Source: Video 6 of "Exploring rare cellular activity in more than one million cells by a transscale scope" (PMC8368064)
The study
The authors build a wide-field imaging system (a 2x machine-vision lens and a 120-megapixel camera) that covers about 14.6 x 10.1 mm at a few-micrometre resolution, and use it to look for rare cells in large populations.

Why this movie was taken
It belongs to the starvation experiment on Dictyostelium discoideum (Ax2) in a glass-bottom dish at 22 °C. Cells express a fusion of Flamindo2 (green, dims when cAMP rises, also pH-sensitive) and mRFP (red, insensitive to cAMP, much less pH-dependent). Yellow means both signals are strong; redder means a higher mRFP/Flamindo2 ratio. Top: full field. Middle: magnified view of the small box, whose position differs between first and last frames; white and pink arrows mark two cells of interest from about 05:38. Bottom: map of software-detected candidate cell-engulfment (entosis) events; the dot colour code is not explained. Images every 30 s; clock is hh:mm since starvation. Scale bars 5 mm and 100 µm.

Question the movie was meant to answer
Do any starving cells take in a neighbour, and if so, when and where in the field?

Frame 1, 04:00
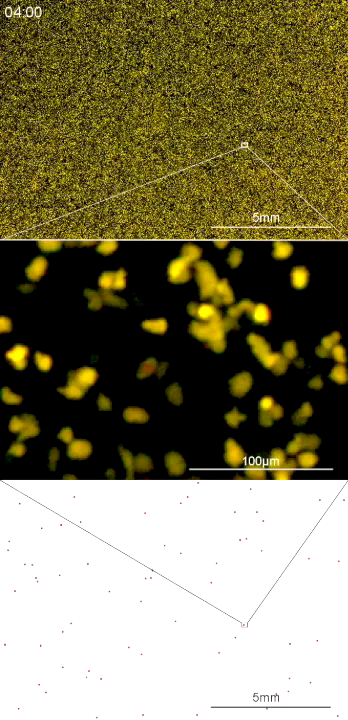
These are Dictyostelium amoebae, free-living cells that normally eat bacteria. Once starved, they switch on developmental genes, including cAMP receptors and adenylyl cyclase, and relay cAMP pulses that guide them by chemotaxis into aggregates. The engulfing machinery they use for food, an actin cup that closes into an acidifying vacuole, could in principle take in a neighbour. The paired reporter can reveal this: a swallowed cell should lose Flamindo2 signal as it acidifies while its mRFP persists, raising the mRFP/Flamindo2 ratio. High cAMP also dims Flamindo2, so a ratio change alone does not prove engulfment; a compact mRFP-rich body inside another cell would be stronger evidence.

At four hours the population is still pre-aggregative: the lawn is nearly even across the field, with no streams, mounds or clear cAMP waves. Up close, cells lie singly or in small, loose contacts. Rounded, wedge-shaped and star-shaped outlines suggest cells extending protrusions in different directions without a shared heading. Most carry both signals, their brightness probably varying with expression and cell thickness. One dim cell has an mRFP-rich interior, possibly ingested material or its own acidic compartment. Scattered detections mark only candidates, sparse among a very large population, and no engulfment can be established from this single frame.

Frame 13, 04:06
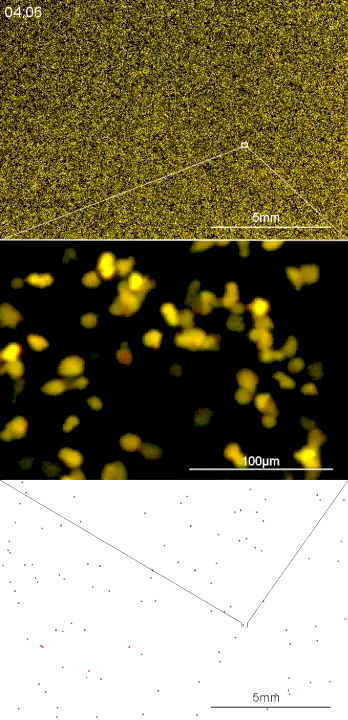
The cells are crawling and exchanging neighbours without yet committing to an aggregate. In the magnified region, a loose clump opens into a ring by about 04:03, then breaks into smaller groups. Contacts that form and dissolve within minutes suggest weak adhesion and motility with no lasting shared direction. Across the lawn there is still no stream or clear cAMP wave.

The dim cell with the mRFP-rich interior is more informative. It moves slowly, roughly 15–20 µm in six minutes, and the compact body travels with it throughout. cAMP pulses typically rise and fall within minutes and act on the whole cytosol, so this lasting, confined ratio change fits an acidic vacuole better. It could hold an engulfed cell, a fragment or the cell's own autophagic material; its entry was not seen. The faint neighbour beside it at 04:00 was not swallowed but drifted apart.

The candidate map gains marks while many earlier ones persist, but it does not establish new engulfments.

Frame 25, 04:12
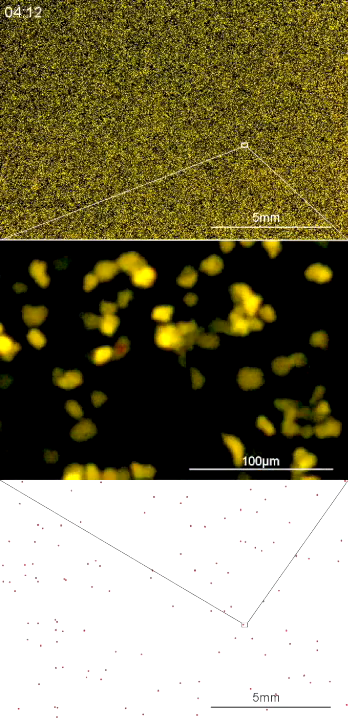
The dim cell with the mRFP-rich interior now has a neighbour pressed against it, but the contact has not become engulfment. A bright cell reaches its flank at about 04:09–04:10 and stays there to 04:12, with both outlines separate and no cup or surrounding rim. The dim cell itself ends only about 6 µm from where it started. Its mRFP-rich interior has now lasted twelve minutes, which further favours a standing acidic compartment over a cAMP pulse, although its origin is unknown.

Other cells remain motile. A faint cell crawls roughly 25 µm in about four minutes, spreading into a crescent broadside to its path, then stalls and becomes wedge-shaped. Probably a broad actin-rich front drove it before losing its polarity. Another faint cell joins the underside of the central clump, which shifts and gains bright neighbours without becoming a stream.

Across the lawn no cAMP wave or aggregation appears. Candidate marks come and go, with many persisting, and still need checking cell by cell.

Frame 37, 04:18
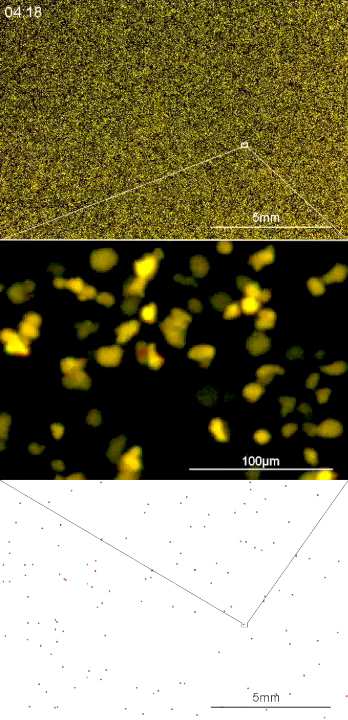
The mRFP-rich cell changes partners without either cell being swallowed. The bright neighbour on its flank has separated by 04:13, correcting any impression of a settled contact. Another bright cell, from the breaking central clump, then reaches its opposite side by 04:16. At 04:17 the two merge into one star-shaped outline with the mRFP-rich patch at one corner, but by 04:18 they lie side by side again. Overlap or tight contact explains this better than engulfment. The patch has persisted for 18 minutes while its cell crawled about 15 µm this interval, so the host stays motile; the patch's origin remains unknown.

The central clump loosens into a cluster and single cells, further evidence of weak adhesion. Below it, a faint wedge-shaped cell loses both signals by 04:14, then elongates, moves and rounds up. Because mRFP falls too, cAMP or acidification alone is unlikely; it has probably spread thinner. The lawn shows no wave or stream.

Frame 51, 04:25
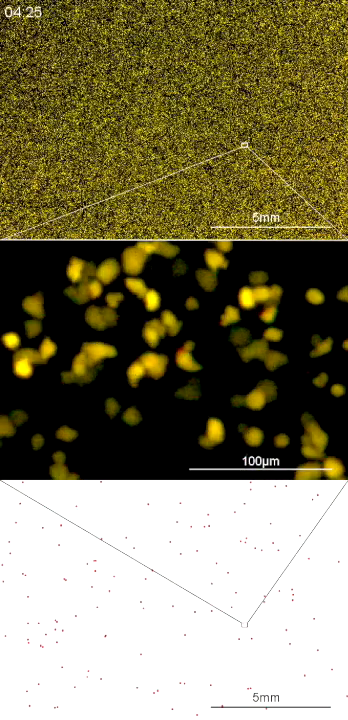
The mRFP-rich cell is caught in a traffic of brief contacts, and its dark-to-Flamindo2 body becomes harder to follow. Through 04:20 it keeps its bright neighbour; at 04:21 a second cell presses in from the other side, and by 04:22–04:24 the mRFP-rich patch is a smear at the edge of a three-cell clump. At 04:25 the patch is no longer distinct there. It may be hidden under a thicker, brighter cell, or the host may have slipped away, so its disappearance shows neither digestion nor engulfment.

A bright cell nearby bends into a hook by 04:24, then a crescent about 10–14 µm closer to the clump, with an mRFP-rich edge facing it. A cup can look like this, but so can a turning cell, and movement between channel exposures can tint edges; nothing is visibly enclosed.

The cells above spread into branches and a ring by 04:22, then compact and separate. Contacts remain reversible, and the lawn still shows no wave or stream.

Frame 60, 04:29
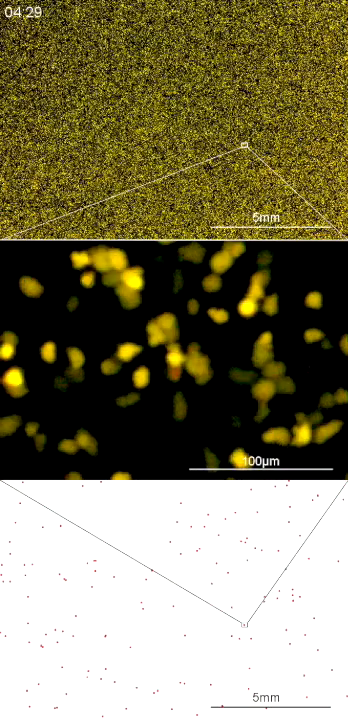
The mRFP-rich body reappears within about a minute, at 04:25–04:26, so its loss at 04:25 was probably concealment under a thicker cell and it is very likely the same body. As the clump opens at 04:26, it sits on one shoulder of an elongated bright cell. It then swings around that cell's flank and by 04:29 projects about 10 µm from the opposite end. It stays mRFP-rich throughout, as expected of a persistently acidic compartment, but its visible separation from the bright cytoplasm fits a low-Flamindo2 cell or fragment stuck to a neighbour better than a vacuole fully enclosed in it.

The hooked cell rounds up by 04:26 with nothing visibly inside, so it was more likely turning than closing a cup. A faint cell beside it stops being separately visible by 04:29 as the pair forms one broader, dimmer outline. Overlap or spreading could explain this; no surrounding rim or mRFP-rich body marks ingestion.

One candidate mark has lain inside the magnified region since 04:00 and shifts roughly as this body does, so the detector has probably been flagging the body; the map is too coarse to prove it. Across the lawn there is still no wave or stream.

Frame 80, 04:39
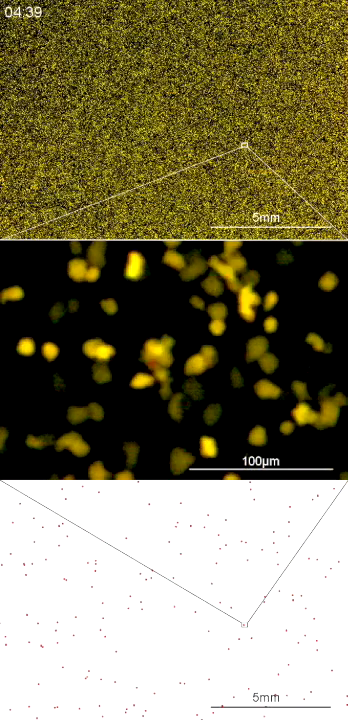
The mRFP-rich body stays low in Flamindo2 while neighbours crawl around it, so it remains a plausible acidic compartment without becoming a demonstrated engulfment. It projects from a bright cell's edge at 04:31, then by 04:34–04:36 lies within a broader outline that has Flamindo2 signal around it. That could be a vacuole inside a host, but a cell passing above or below would look the same. By 04:38 the body sits between a bright cell and a smaller one, and at 04:39 still at such a junction, which favours overlap or sticking over stable enclosure. It ends about 15–20 µm away, probably carried by its host or by attached cells.

At 04:31 a nearby cell shows a strong mRFP-rich edge opposite a Flamindo2-rich one. Movement between exposures explains this brief pairing better than acidification. A smaller, dim mRFP-tinted cell or fragment beside the group persists until at least 04:38, perhaps another low-Flamindo2 body.

A short chain of touching cells forms nearby by 04:39, but the lawn shows no stream or wave.

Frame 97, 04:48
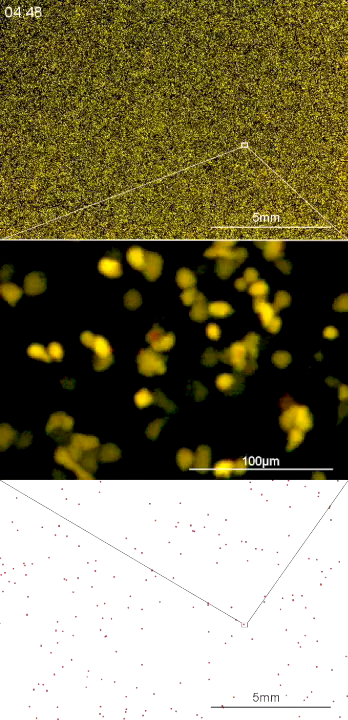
The mRFP-rich body again looks like the interior of a dim cell. At 04:42 it slips out beside the clump and lies within a faint outline about 13 µm wide, much as at 04:00. This weakens my 04:29 preference for a stuck cell or fragment and favours a dim host that bright neighbours repeatedly cover or touch. The body then rides against an elongated bright cell from 04:44 to 04:46, and by 04:48 sits beside a rounder one with a faint margin on its free side, about 20 µm from its 04:39 position. A long-lived acidic vacuole remains plausible, but its entry is still unseen.

A second dim, mRFP-tinted cell or fragment appears at the edge of a bright cluster at 04:48. It could have emerged from beneath the cluster, so this is not evidence of fresh acidification.

Nearby cells join into a branching chain by 04:45, then break into shorter groups by 04:46–04:48. Contacts are longer-reaching but still reversible, and no stream or wave crosses the lawn.

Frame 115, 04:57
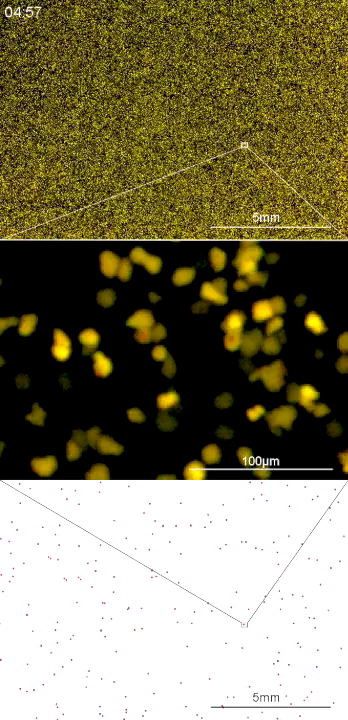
A second, better candidate for an ingested body is now visible. A bright cell in the central cluster carries an mRFP-rich spot from 04:49, possibly faintly at 04:48. By 04:54 the spot is compact, roughly 5–7 µm across, with Flamindo2-bright cytoplasm around it, and it is still there at 04:57. It stays with the host as the cell changes shape and partners, fitting an acidic vacuole better than a whole-cell cAMP response. Its entry was not seen, so an engulfed cell, a fragment, autophagic material or an overlapping cell all remain possible.

The first body stays mRFP-rich too. Its dim host briefly heads a file of touching cells at 04:51–04:52, which breaks up over the next two minutes, although one small neighbour keeps touching it. The rounded body keeps a faint margin, supporting a dim host, while an elongated brighter cell joins its other side from about 04:54–04:55 and is still pressed against it at 04:57 without either being swallowed.

The mRFP tint beside the other cluster at 04:48 soon fades, so it was no lasting acidic body. No stream or wave crosses the lawn.

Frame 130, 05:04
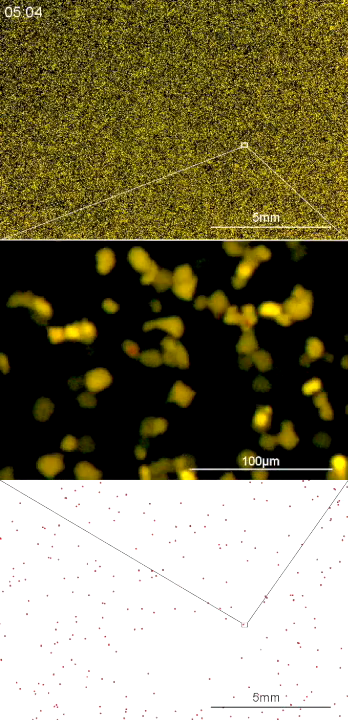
The cells are making more end-to-end contacts, but still drop them within minutes. A compact group beside the first mRFP-rich body opens by 05:02 into a curved file of about four or five cells with the body's dim host at one end, and by 05:04 it has compacted and partly broken. Early developmental adhesion, perhaps with weak local chemotaxis, could produce such files; no wave or stream crosses the lawn.

The first body remains distinct through these rearrangements, ending about 11 µm away. Having lasted about an hour, apart from the gap around 04:25, it fits a long-lived acidic compartment far better than a cAMP pulse, though its entry remains unseen.

The second candidate probably persists as well. A bright neighbour lies over its host at 04:58–04:59 and hides the spot, which shows again in the same crowded group at about 05:00–05:01, fades to a tint at 05:02–05:03, and returns at 05:04 as an mRFP-rich patch near a cell junction. Gaps of a minute or two among overlapping cells leave the match probable rather than certain, but repeated return within one group fits a lasting acidic body that is intermittently covered.

Two cells with sharply opposed mRFP and Flamindo2 edges at 05:01 lose them by 05:02, so movement between exposures is likelier than acidification.

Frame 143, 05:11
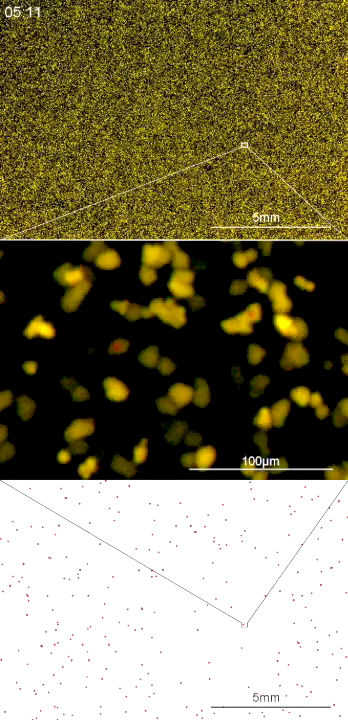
The dim host cell now travels alone, giving the clearest evidence so far that its mRFP-rich body lies within its own outline. From 05:05 to 05:11 no bright neighbour touches it. The body, roughly 6–7 µm across, sits off-centre in a cell about 12 µm wide, with Flamindo2-containing cytoplasm mostly on one side. Overlap with a passing bright cell therefore cannot explain the ratio, although a small cell stuck to the surface still could. The host drifts only about 10 µm, and a large acidic vacuole remains the best reading. Whether it holds a neighbour or the cell's own material is unknown.

The second mRFP-rich spot stays with a bright group nearby. The group loses one cell by 05:05, packs into a nearly single outline by 05:08, then shows separate lobes again by 05:11, so this was tight contact rather than engulfment. Through it all the spot keeps its place in one lobe, and from 05:10 it lies in the cell at the end of the file. That favours a compartment belonging to one cell, probably the candidate first seen at 04:49, although overlap within the group is not excluded.

Another pair stays together from about 05:06 and gains a dim third cell by 05:09, a somewhat longer contact that may reflect growing adhesion. No stream or wave crosses the lawn.

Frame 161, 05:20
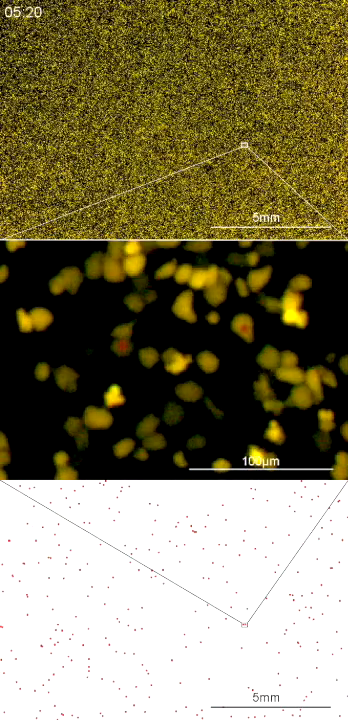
A second cell now gives the strongest sign yet of an enclosed acidic compartment. Its mRFP-rich spot, carried through the clump since at least 05:05, dims briefly at 05:12–05:13 as neighbours crowd over it, then returns in nearly the same place; overlap could explain it until 05:15. By 05:17 the host stands apart and rounded, about 16 µm across, with Flamindo2-bright cytoplasm all around a roughly 6–7 µm body. The body persists as the cell becomes pear-shaped by 05:20. A cAMP rise should dim the whole cytosol, so an acidic vacuole fits better. A further candidate mark joins the first inside the magnified region between about 05:15 and 05:18, as this host comes clear, so the detector probably flags it only once the body is plainly enclosed.

Its contents are probably a neighbour, a fragment or autophagic material. No cup or entry was seen, and it is probably, not certainly, the candidate present at 04:49–04:57.

The first host hardly moves and keeps its body even when a dim cell touches it by 05:18–05:20; nothing is swallowed. Elsewhere an arc of touching cells at 05:12 soon regroups, and no stream or wave crosses the lawn.

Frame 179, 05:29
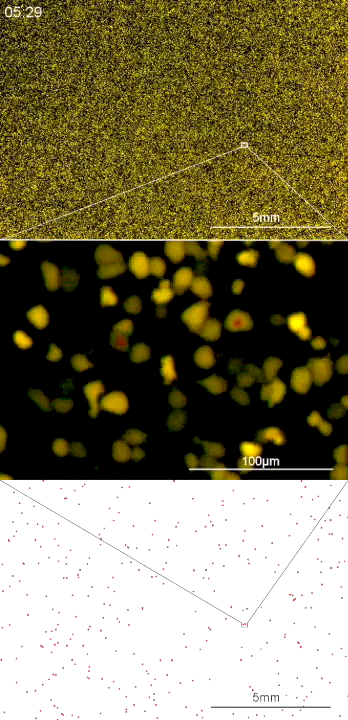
The second host keeps its mRFP-rich body fully inside, strengthening the case for a stable acidic vacuole. From 05:23 to 05:26 the cell is rounded and free of neighbours, with a nearly complete ring of Flamindo2-bright cytoplasm around the body. An elongated cell presses on its flank at 05:27 and has left by 05:29 without disturbing the body or being taken in. Persistence through these shape changes argues against chance overlap, but the contents remain unidentified.

Both hosts shift by only a few micrometres while neighbours rearrange, perhaps because a large vacuole hinders crawling, although the first host moved more freely earlier. That first host keeps its body and the cell touching it throughout, a longer contact with no sign of ingestion.

The cluster above packs tightly by 05:24, then opens into elongated cells by 05:26 and smaller groups by 05:29. Adhesion is still reversible, and the lawn shows no clear stream or wave.

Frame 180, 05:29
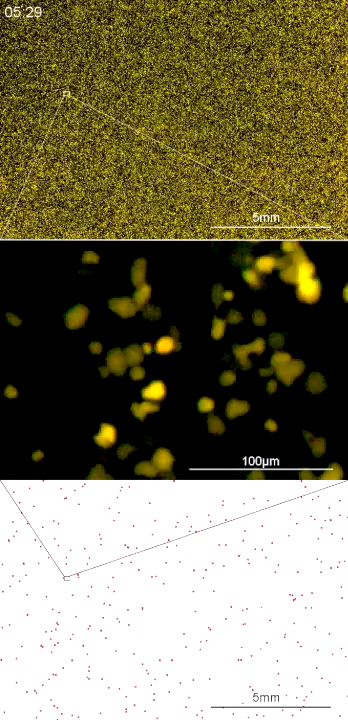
The view has moved to a different group of starving cells at the same clock time, so the two hosts have not vanished. They have simply left the magnified region, and the fate of their mRFP-rich bodies can no longer be followed. Neither host's body was seen to enter, so both remain probable acidic vacuoles rather than witnessed engulfments.

The new neighbourhood is more sparsely populated, with single cells, short chains and one crowded, bright cluster whose intensity probably reflects overlapping cells as well as expression. Most cells carry both signals, and none shows a convincing mRFP-rich body ringed by Flamindo2-bright cytoplasm. A small mRFP-rich fleck lies between a bright rounded cell and a smaller neighbour, and another faint tint marks a dim cell. Either could be acidic material or movement between exposures, and one moment cannot decide. This gives a useful starting point: an engulfment here might be caught from first contact. The lawn still shows no stream or clear wave.

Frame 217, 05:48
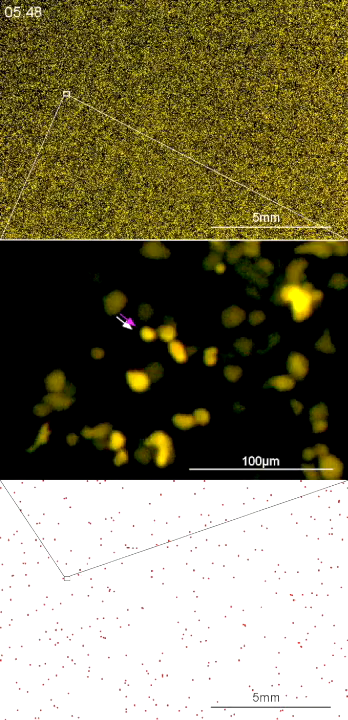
The two marked cells are the best candidates so far for an engulfment followed from first contact. The authors' arrows name the larger, dimmer cell (about 12 µm) as engulfer and the brighter one, only about 6–7 µm across, as prey. They have stayed side by side since 05:29, touching and parting, and from about 05:42 they no longer separate. At 05:43–05:44 the small cell looks drawn out into a neck against the larger; at 05:45 they share a three-lobed outline with the prey's signal at one tip. A dimmer lobe, probably the host's rear, then stretches away and is pulled in, leaving by 05:48 one compact, brighter outline about 10–12 µm across.

The joint outline shrinks from about 190 to 135 µm² while total mRFP and total Flamindo2 stay within a few per cent. Neither cell has left, so the larger has probably wrapped its actin cortex around the smaller; one cell lying on the other would add up the same way, and no cup or inner boundary is resolved.

Flamindo2 is still strong, with no distinct mRFP-rich body and no candidate mark at the pair. A newly closed vacuole might not have acidified yet, so delayed loss of Flamindo2 is the test. The mRFP-rich fleck beside the small cell at 05:29 has gone, so it was not a lasting acidic body.

Neighbouring cells regroup, and the lawn remains without streams or a clear wave.

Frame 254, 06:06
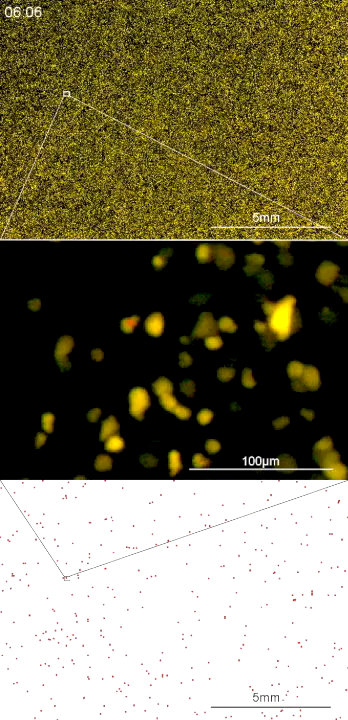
The marked pair now behaves as expected if the larger cell had engulfed the smaller: the merged cell first keeps its Flamindo2 signal, then gains an mRFP-rich interior. Neighbours press on it from 05:49 to 05:56, but it stays a distinct compact lobe, so little doubt about identity remains. Until 05:55 its ratio matches that of other cells. The mRFP-rich zone appears at about 05:56–05:57 and by 05:58 is already an off-centre spot about 5 µm across in a cell about 12 µm wide. Its mRFP/Flamindo2 ratio then climbs from about 1.3 to 1.8 by 06:00–06:02 and 2.2 by 06:06. The cell has lost about a quarter of its total Flamindo2 but only a tenth of its mRFP, and no second cell comes away when it stands alone.

Probably the vacuole closed around 05:45–05:48 and proton pumps then acidified it over some ten minutes or more, quenching the prey's Flamindo2 while sparing mRFP. A cAMP rise should affect the whole cytosol and pass within minutes, so it fits less well, but closure itself was not resolved.

A candidate mark appears at this cell's place at about 05:56–05:57, so the detector registers acidification rather than contact. Across the lawn the marks hold near 280–290, with one patch about one and a half times denser than average throughout.

By contrast, an mRFP-tinted cell beside the bright cluster at 05:54 loses its tint by 05:57. Nearby cells form short, changing files, and no stream or clear wave appears.

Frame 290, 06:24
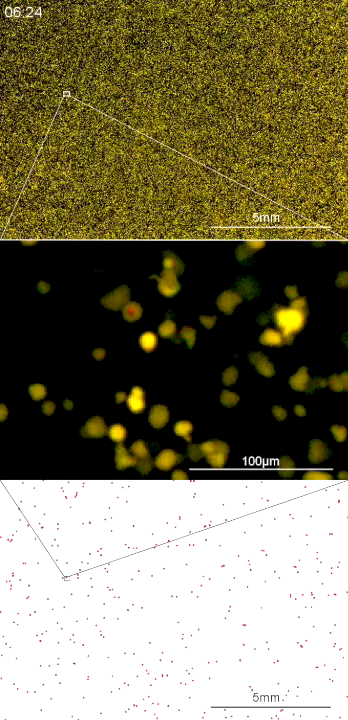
The cells around the marked host now give what looks like a first local cAMP response, and it separates cAMP from acidity. Between about 06:12 and 06:17 many cells in the magnified region turn mRFP-rich across their whole outline, dim ones most plainly, peaking at 06:13–06:14 and recovering by 06:18; the lawn around them shifts faintly the same way. Such a brief, shared, whole-cell dip in Flamindo2 is expected of relayed cAMP, although no travelling front or stream is resolved.

The marked host joins in. Its cytoplasm rises from a mRFP/Flamindo2 ratio of about 1.15 to 1.34 and returns by 06:18, so it appears alive and still signalling. Its mRFP-rich body does not recover: its ratio reaches about 2.7 by 06:13 and stays there to 06:24. Steady acidity in a vacuole explains that difference; a cAMP rise alone does not.

At 06:06–06:09 the body lies near the cell's edge. By 06:15 the host has rounded to about 14 µm, with cytoplasm carrying both signals all around a body roughly 6–7 µm across. That is close to the size of the small cell that disappeared at 05:48, so a whole swallowed neighbour is likelier than a fragment, with its mRFP not yet digested. Closure remains unresolved. The host crawls about 8 µm, mostly before 06:15, then almost stops; the large vacuole may hinder it. A dim cell beside it at 06:24 keeps a separate outline.

Candidate marks across the lawn hold near 270–290.

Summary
Starved Dictyostelium amoebae prepare to aggregate but keep the actin and vacuole machinery they use for feeding. Flamindo2 dims in acid, or when cAMP rises, while mRFP persists, so a lasting, confined mRFP-rich body suggests an acidic vacuole. From 04:00 to 06:24 the cells crawled, formed rings, files and clumps, and separated within minutes; no stream, mound or travelling cAMP wave appeared. One dim host carried an mRFP-rich body from 04:00 to 05:29, hidden for about a minute near 04:25. A second body, probably the same one from 04:49 although often covered, was plainly ringed by Flamindo2-bright cytoplasm from 05:17 to 05:29. Neither entry was seen. At a second site, a larger and a smaller cell stayed in contact from 05:42 and formed one compact outline by 05:48 with their total signals conserved. An mRFP-rich zone followed at 05:56–05:57, strengthened until about 06:13, and then held steady in a body about 6–7 µm across inside a rounded host. Around 06:12–06:17 many neighbours, and the host's own cytoplasm, showed a brief whole-cell Flamindo2 dip, probably an early local cAMP response, while the body did not recover. The larger cell had probably engulfed and acidified its neighbour.

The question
The movie answers this largely for one pair. At least one starving cell probably took in a neighbour: lasting contact at 05:42, one outline at 05:45–05:48, and an mRFP-rich interior from 05:56. Neither cell left, and no second cell came away in the following half hour. No cup, closure or inner membrane was resolved. The two earlier hosts support stable acidic bodies but not how they arose. The magnified sites lie nearly 8 mm apart. Candidate marks are scattered across the whole field, rising from about 60–80 at 04:00 to nearly 300 by 05:45 and then levelling off, with one patch only about one and a half times denser than average. At the marked pair the mark appeared with acidification, about 14 minutes after lasting contact, so the map probably reports acidified bodies rather than entries. Individual marks are unverified.

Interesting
First, acidification took time. The mRFP-rich zone appeared about 9–11 minutes after the outlines merged and took roughly another 16 minutes to reach its plateau. Bacteria-containing phagosomes in Dictyostelium become acidic about five or six minutes after uptake (PMC2796722). Late closure, or buffering by a whole-cell prey, could explain the difference. My confidence is low to moderate, from one event; a membrane marker with a V-ATPase reporter and a cAMP-insensitive pH sensor would test it.

Second, the brief dip at 06:12–06:17 acts as a control within the movie: cAMP-like changes come and go across whole cells in about five minutes, while mRFP-rich bodies last, for nearly 90 minutes in the first host. In the companion movie of the same field, clear waves follow later, from about 07:00–07:30. That the dip is cAMP is likely but not proven, since Flamindo2 also senses pH. Prey may be digested slowly, or mRFP may resist proteases. Mixing differently labelled cells, with prey viability and lysosomal protease markers, would separate neighbours from autophagic material.

Third, the marks rise about fourfold and then level off well before streaming. Long-lived bodies may accumulate until loss balances gain, engulfment may rise as adhesion develops, or detection may drift. Confidence is high for the marks, low for the biology. Manual scoring of new events, with fed controls and adhesion mutants, would test it.

